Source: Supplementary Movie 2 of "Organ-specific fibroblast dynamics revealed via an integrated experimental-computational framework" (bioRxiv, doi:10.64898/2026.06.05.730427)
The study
The authors compare primary fibroblasts from adult mouse heart and lung in culture, untreated or with cytokine cocktails meant to mimic proinflammatory, anti-inflammatory or fibrotic surroundings. They measure cell shape, migration, division and collagen production, and build a computational model of cells and collagen.

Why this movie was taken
It appears to belong to the live collagen imaging, cited in the text as Supplementary Movies 1-4. Cardiac fibroblasts from Col1-GFPtpz mice make GFP-tagged collagen I (alpha 2 chain), so green reports collagen I. Cells were grown on gelatin-coated slides in medium with ascorbic acid, with or without cytokines, and imaged on a confocal microscope. Nuclei were dyed far-red in this assay, but only green is seen in the frames shown. Single panel. The printed clock runs from 48 to 70 hours, 12 frames, so about 2 h apart if evenly spaced; its zero point is not stated. No scale bar is seen. The caption does not say which cytokine condition this is.

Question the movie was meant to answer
How are the amount, position and arrangement of collagen I around cardiac fibroblasts over time in this culture condition?

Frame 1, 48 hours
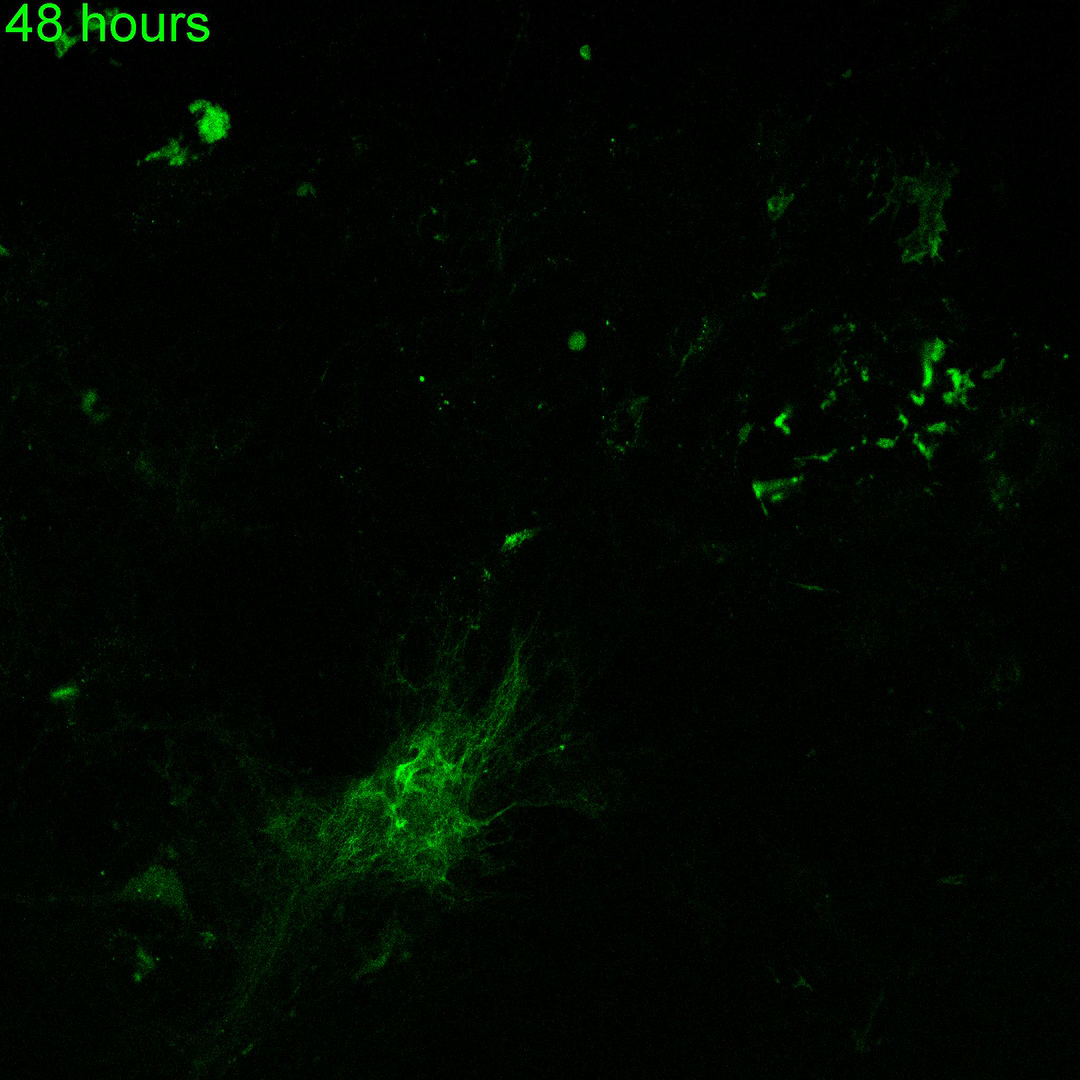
Adult mouse cardiac fibroblasts here are building a collagen I matrix, and GFP on the alpha 2 chain reports the protein both inside cells and once deposited. From other work, fibroblasts fold two alpha 1 chains and one alpha 2 chain into procollagen in the ER, where ascorbate supports the proline hydroxylation that stabilises the triple helix. They then secrete it, proteases trim the propeptides, and fibrils assemble near the cell surface, guided by fibronectin and integrins and pulled into line by cell traction. The movie asks how much collagen accumulates, where, and in what arrangement; the cytokine condition is not given.

At 48 hours deposition is already under way but very uneven. One dense meshwork has tangled, bright strands at its core and finer, roughly parallel fibrils fanning out along one main axis, which suggests that one cell or a small group has laid down and tensioned a network. Elsewhere collagen sits in short, compact clumps without a fibrillar web, perhaps aggregates, matrix fragments or material on cell debris. A few faint, smooth, cell-shaped patches probably hold procollagen still inside fibroblasts. Much of the field is dark, but with nuclei not shown, I cannot tell low-producing cells from empty substrate.

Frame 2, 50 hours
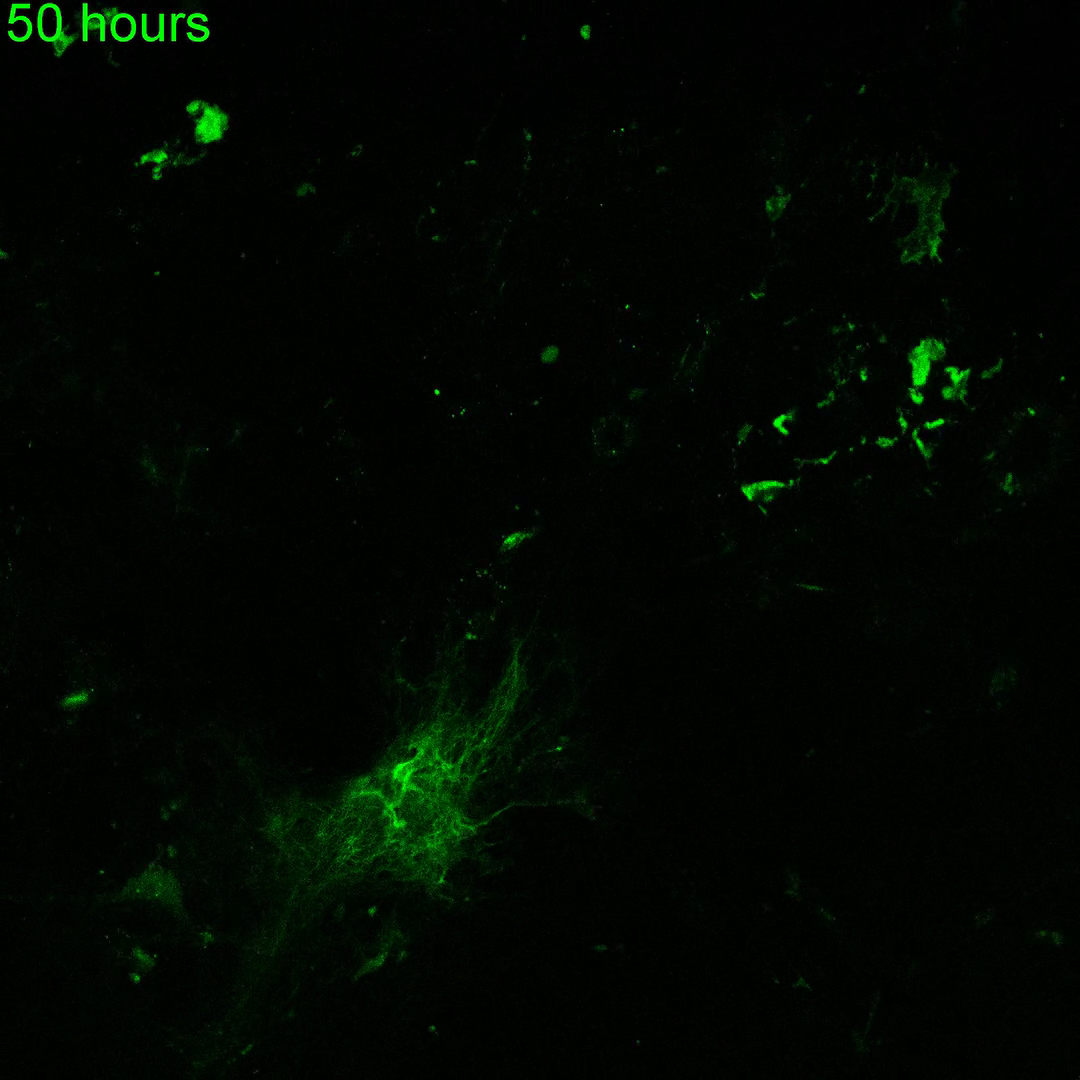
The established collagen network is holding its architecture rather than visibly growing: over two hours the meshwork keeps the same tangled core, fan of fibrils and long side strand. That persistence fits extracellular fibrils anchored to cells or substrate. Its finest fibrils look dimmer while several compact clumps look brighter and broader, including one in the clump-rich area whose two lobes now appear joined. A small focus shift could produce both changes, so I would not call this matrix loss or new secretion.

Smaller collagen-bearing objects do move. A smooth round body shifts by about its own width or more, perhaps a rounded cell or loose debris, and a faint elongated scatter of puncta becomes a ring around a dark centre, possibly vesicles around the nucleus of a fibroblast changing shape. The jagged patch beyond the clumps keeps almost its exact outline, which weakens my earlier reading of such patches as intracellular procollagen; this one may be deposited material or a stationary cell.

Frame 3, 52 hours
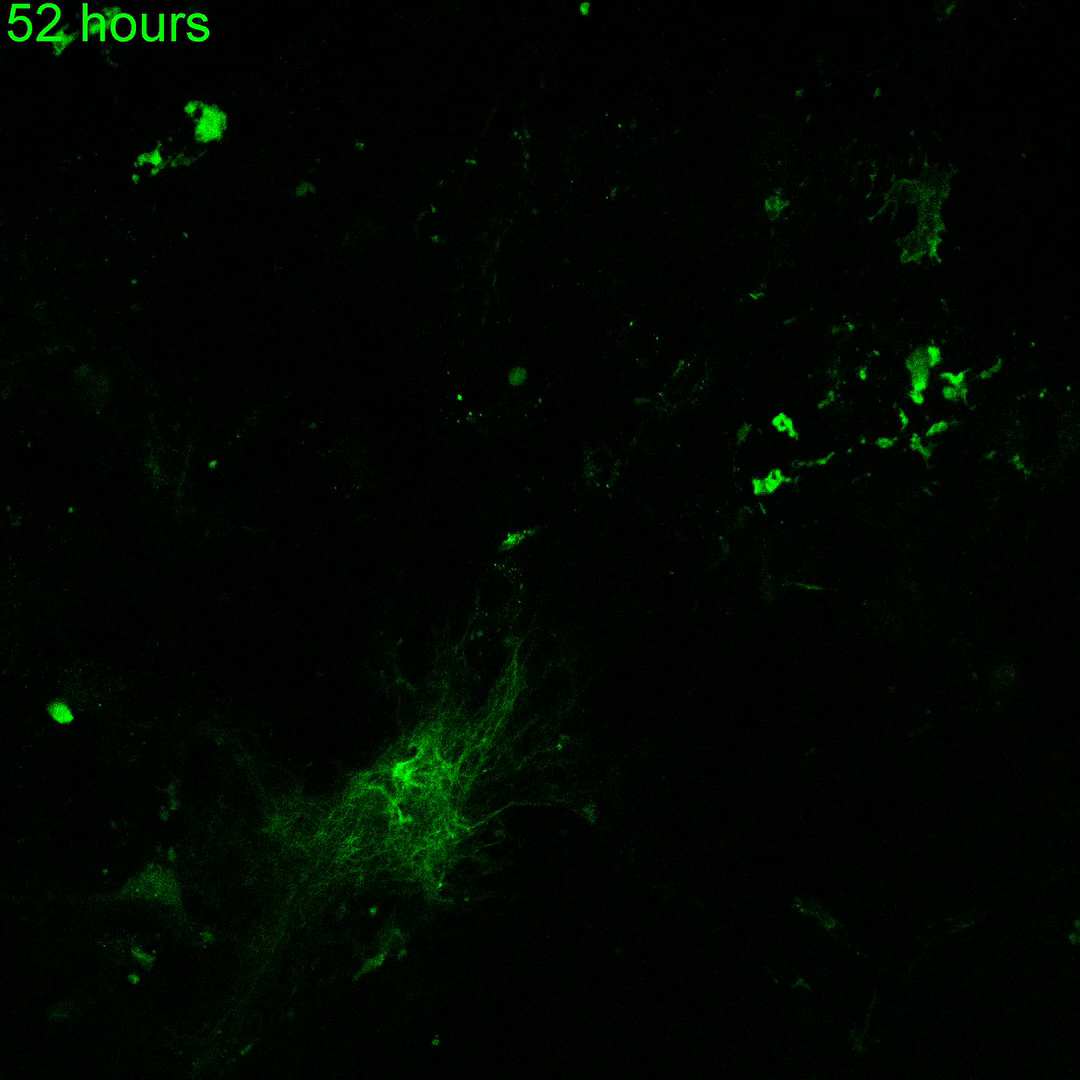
The main collagen I network is being held and locally reshaped rather than expanding. Its fan of fibrils and long side strand keep their positions, while the bright strands at its core shift into a more compact, branched knot, probably because a cell on or within the mesh is pulling on them. A small focus change could contribute, and overall signal gives no clear sign of net deposition.

Short collagen clumps are also deforming one by one: a wedge has become shorter and more folded, and a nearby arc now looks closed, while adjacent pieces stay put. That argues against stage drift and suggests unlabelled fibroblasts tugging on loosely anchored material.

The smooth round body moves again, by about twice its width, and an elongated body left of the network becomes rounder and brighter, perhaps a cell rounding up or debris turning. The punctate ring has shifted and lost its regular outline, consistent with vesicles in a moving cell; other puncta now trace an arc beyond the network's tip.

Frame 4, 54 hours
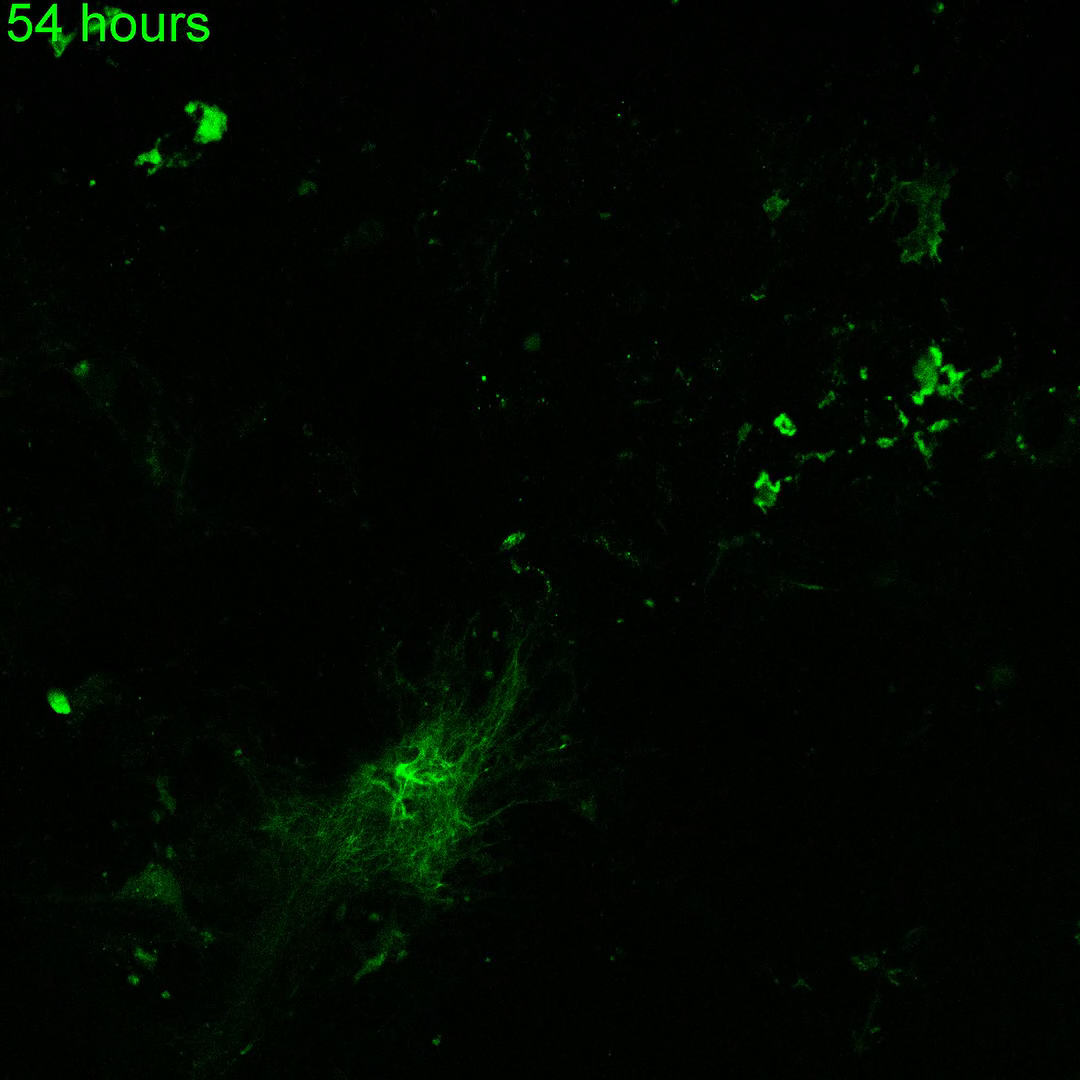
The fibroblasts are still rearranging collagen I locally, with no clear net build-up. The main network keeps its fan and side strand, but the strands at its core now spread into longer, sharper branches, so the compact knot at 52 hours was not the start of steady contraction. Changing traction from a cell in the mesh could explain this, as could a slight focus shift.

Among the clumps, the folded wedge has swung roughly a quarter turn, the neighbouring loop has lost its tail and rounded up, and one piece has been drawn against the two-lobed clump. Nearby pieces and the jagged patch barely move, which again favours cells pulling on loose collagen individually.

The punctate ring is gone and an elongated scatter lies nearer the network, probably the same vesicle-bearing cell after migrating. The puncta beyond the network's tip have tightened into a hook. The smooth round body moves on, and bright puncta near it shift in a similar direction, perhaps carried by one unlabelled cell.

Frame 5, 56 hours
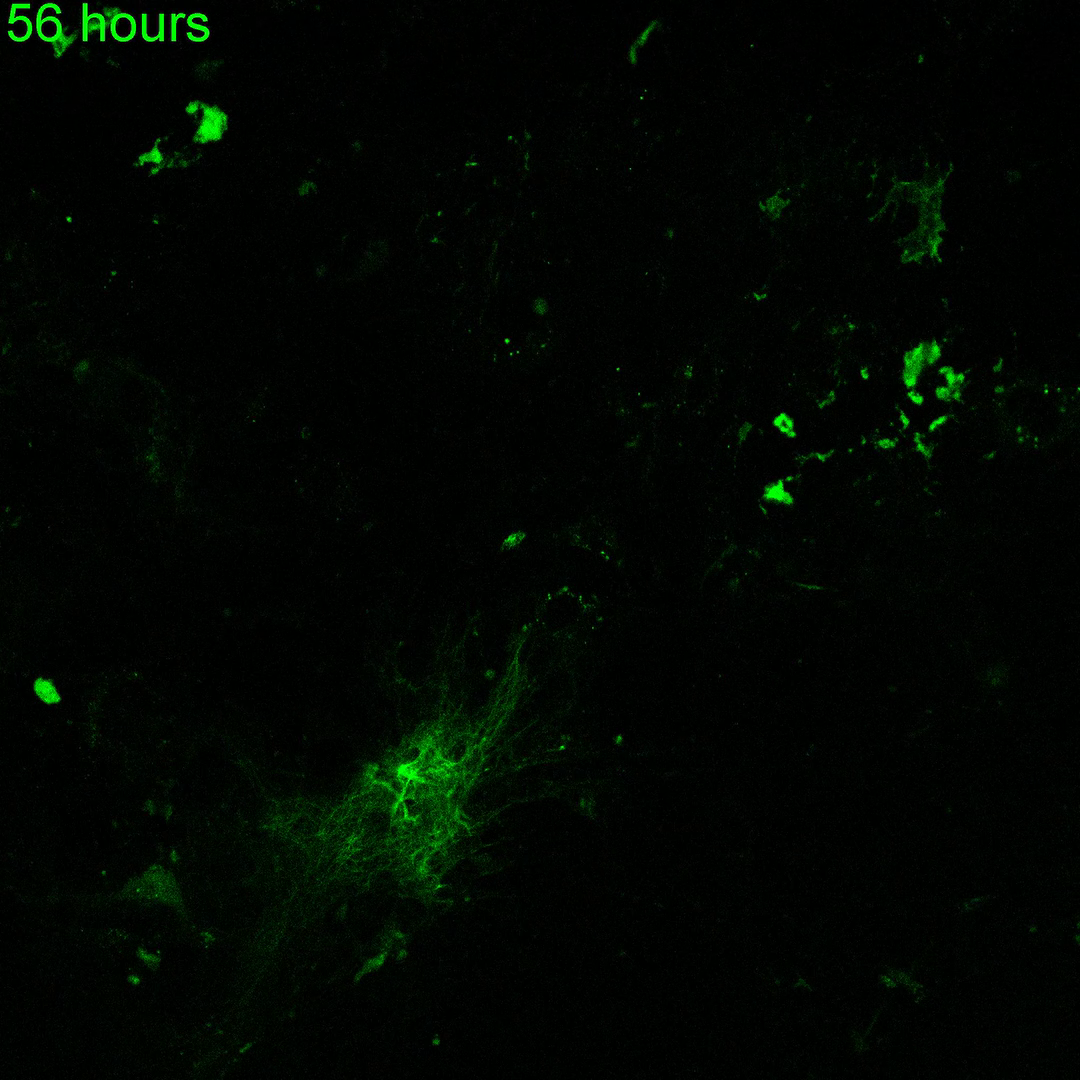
The fibroblasts keep remodelling collagen I locally, still without clear net deposition. A bright, bent collagen rod now lies at the edge of the field far from the network, where nothing was visible at 54 hours. A fibroblast may have carried it in, or it may have drifted in or come into focus; building so compact a piece there within two hours is less likely.

The main network holds its fan and branched core, with a small dark gap now plain beside the core strands, but the long side strand has mostly faded beyond its base. The small body at its far end stays in place, so the whole strand has not simply been reeled in. Loss of tension, a focus change or degradation are all possible.

Among the clumps, the wedge has collapsed from an open, folded shape into a compact mass, which fits crumpling by cell traction better than new synthesis. The largest clump has parted from the neighbour drawn against it at 54 hours and from the small piece beneath, so those joinings were contact or overlap, not lasting fusion. The loop regains a short tail and the jagged patch barely changes.

The hook of puncta at the network's tip has opened into a ring around a dark oval, supporting vesicles around the nucleus of a moving fibroblast. They could carry procollagen, internalised collagen or autofluorescent lysosomal material.

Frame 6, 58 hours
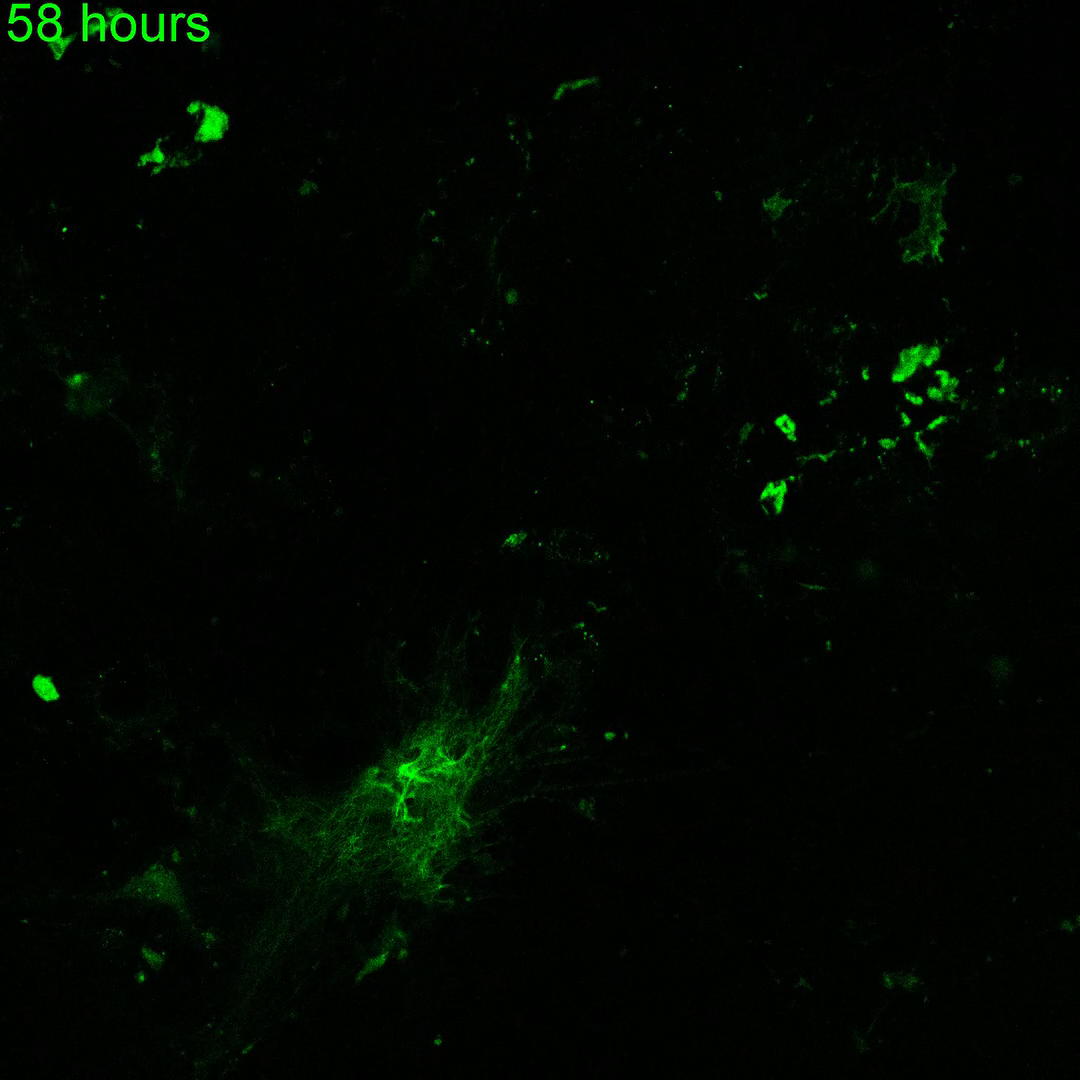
The fibroblasts keep pulling collagen I about without clear net deposition. The main network is quiet in this interval: its fan and core branches hold, and the dark gap beside the core strands stays open. In osteoblast cultures making similarly tagged collagen, cells push fibrils outward to form such holes (PMC6759523); a cell doing so here is a guess.

A faint, thin, straight line now runs out from the side strand's bend and continues well past the strand's old end, while the old curved course is only just visible. It may be a fibril drawn out by a departing cell, or a cell process. A pair of compact bodies also sits off this flank of the network, perhaps cell fragments or collagen pieces.

The wedge among the clumps has reopened from a compact mass into a folded piece with a gap, so its collapse at 56 hours was reversible crumpling or turning. The largest clump tilts, while the loop and jagged patch barely change.

Far from the network, the collagen rod has moved about one and a half of its own lengths and swung toward a flatter angle, keeping its bend, probably carried by a fibroblast. The smooth round body and nearby puncta again travel together, strengthening the idea that one cell carries both. At the network's tip the punctate ring has broken open, while the neighbouring scatter now outlines a dark oval, probably vesicles around another cell's nucleus.

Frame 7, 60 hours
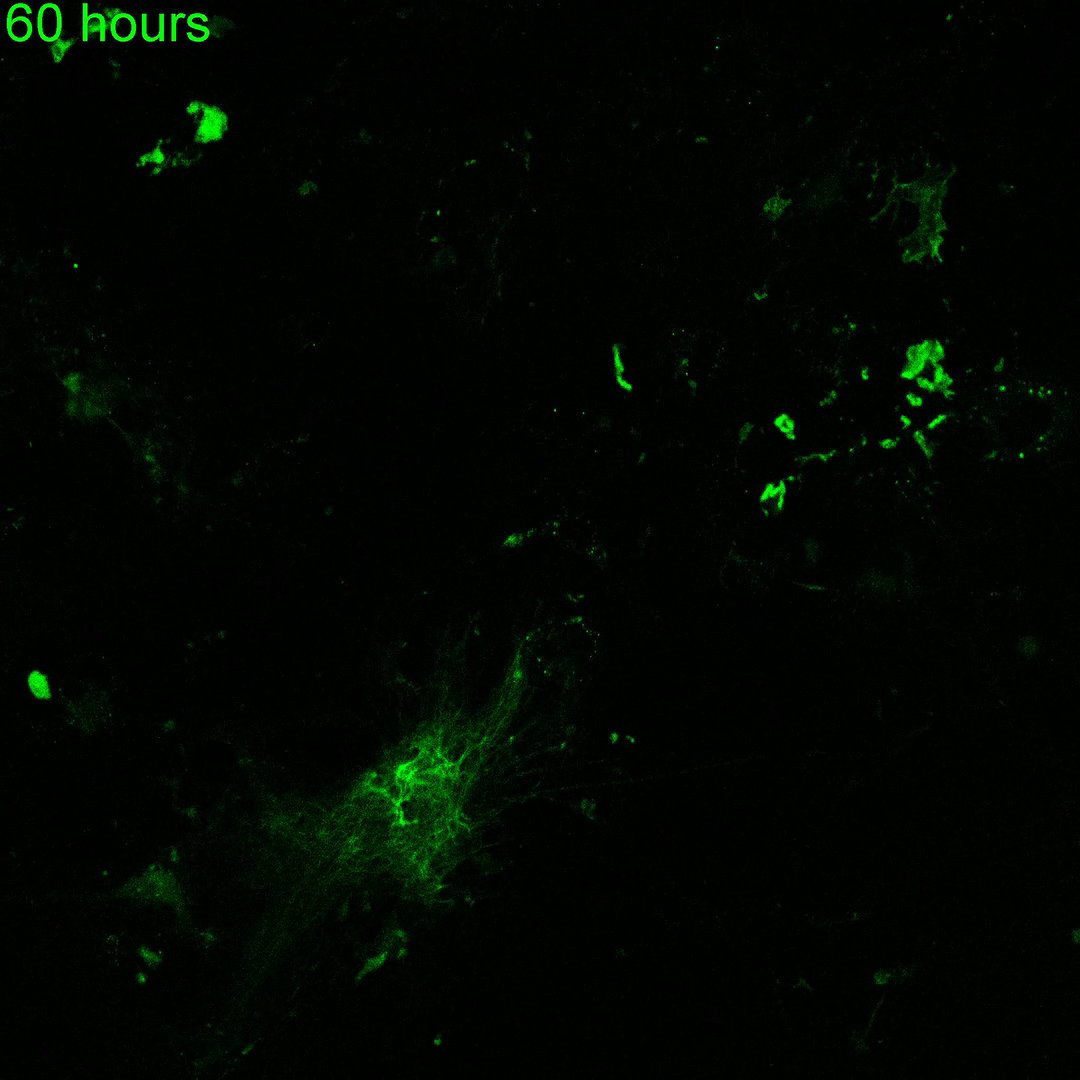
The fibroblasts keep moving collagen I without net deposition, and the network's signal now dips by nearly a tenth, most clearly in its finer fibrils. The jagged patch does not dim with it, so uniform bleaching alone is unlikely; a focus shift or loss of thin fibrils could contribute.

The short rod seen far from the network at 58 hours is gone, and a rod of similar length, now steeper, lies five to six rod lengths away, nearer the clumps. It is probably the same piece carried by a fibroblast, though the jump is large and a two-hour gap leaves its identity uncertain. The smooth round body and its neighbouring puncta are no longer seen where they were, consistent with one cell leaving or changing focal plane.

The largest clump again touches its neighbour around a gap, so these pieces meet and part repeatedly, while the wedge opens slightly and the loop and jagged patch hold. In the main network, the paired core strands draw together and redraw their branches within the fan. The straight line from the side strand reaches farther out and is clearer, but it overshoots the strand's old curved course. It does not show that the original strand survives intact.

At the network's tip, puncta spread into a wide arc around a dark area, supporting a vesicle-bearing cell still there.

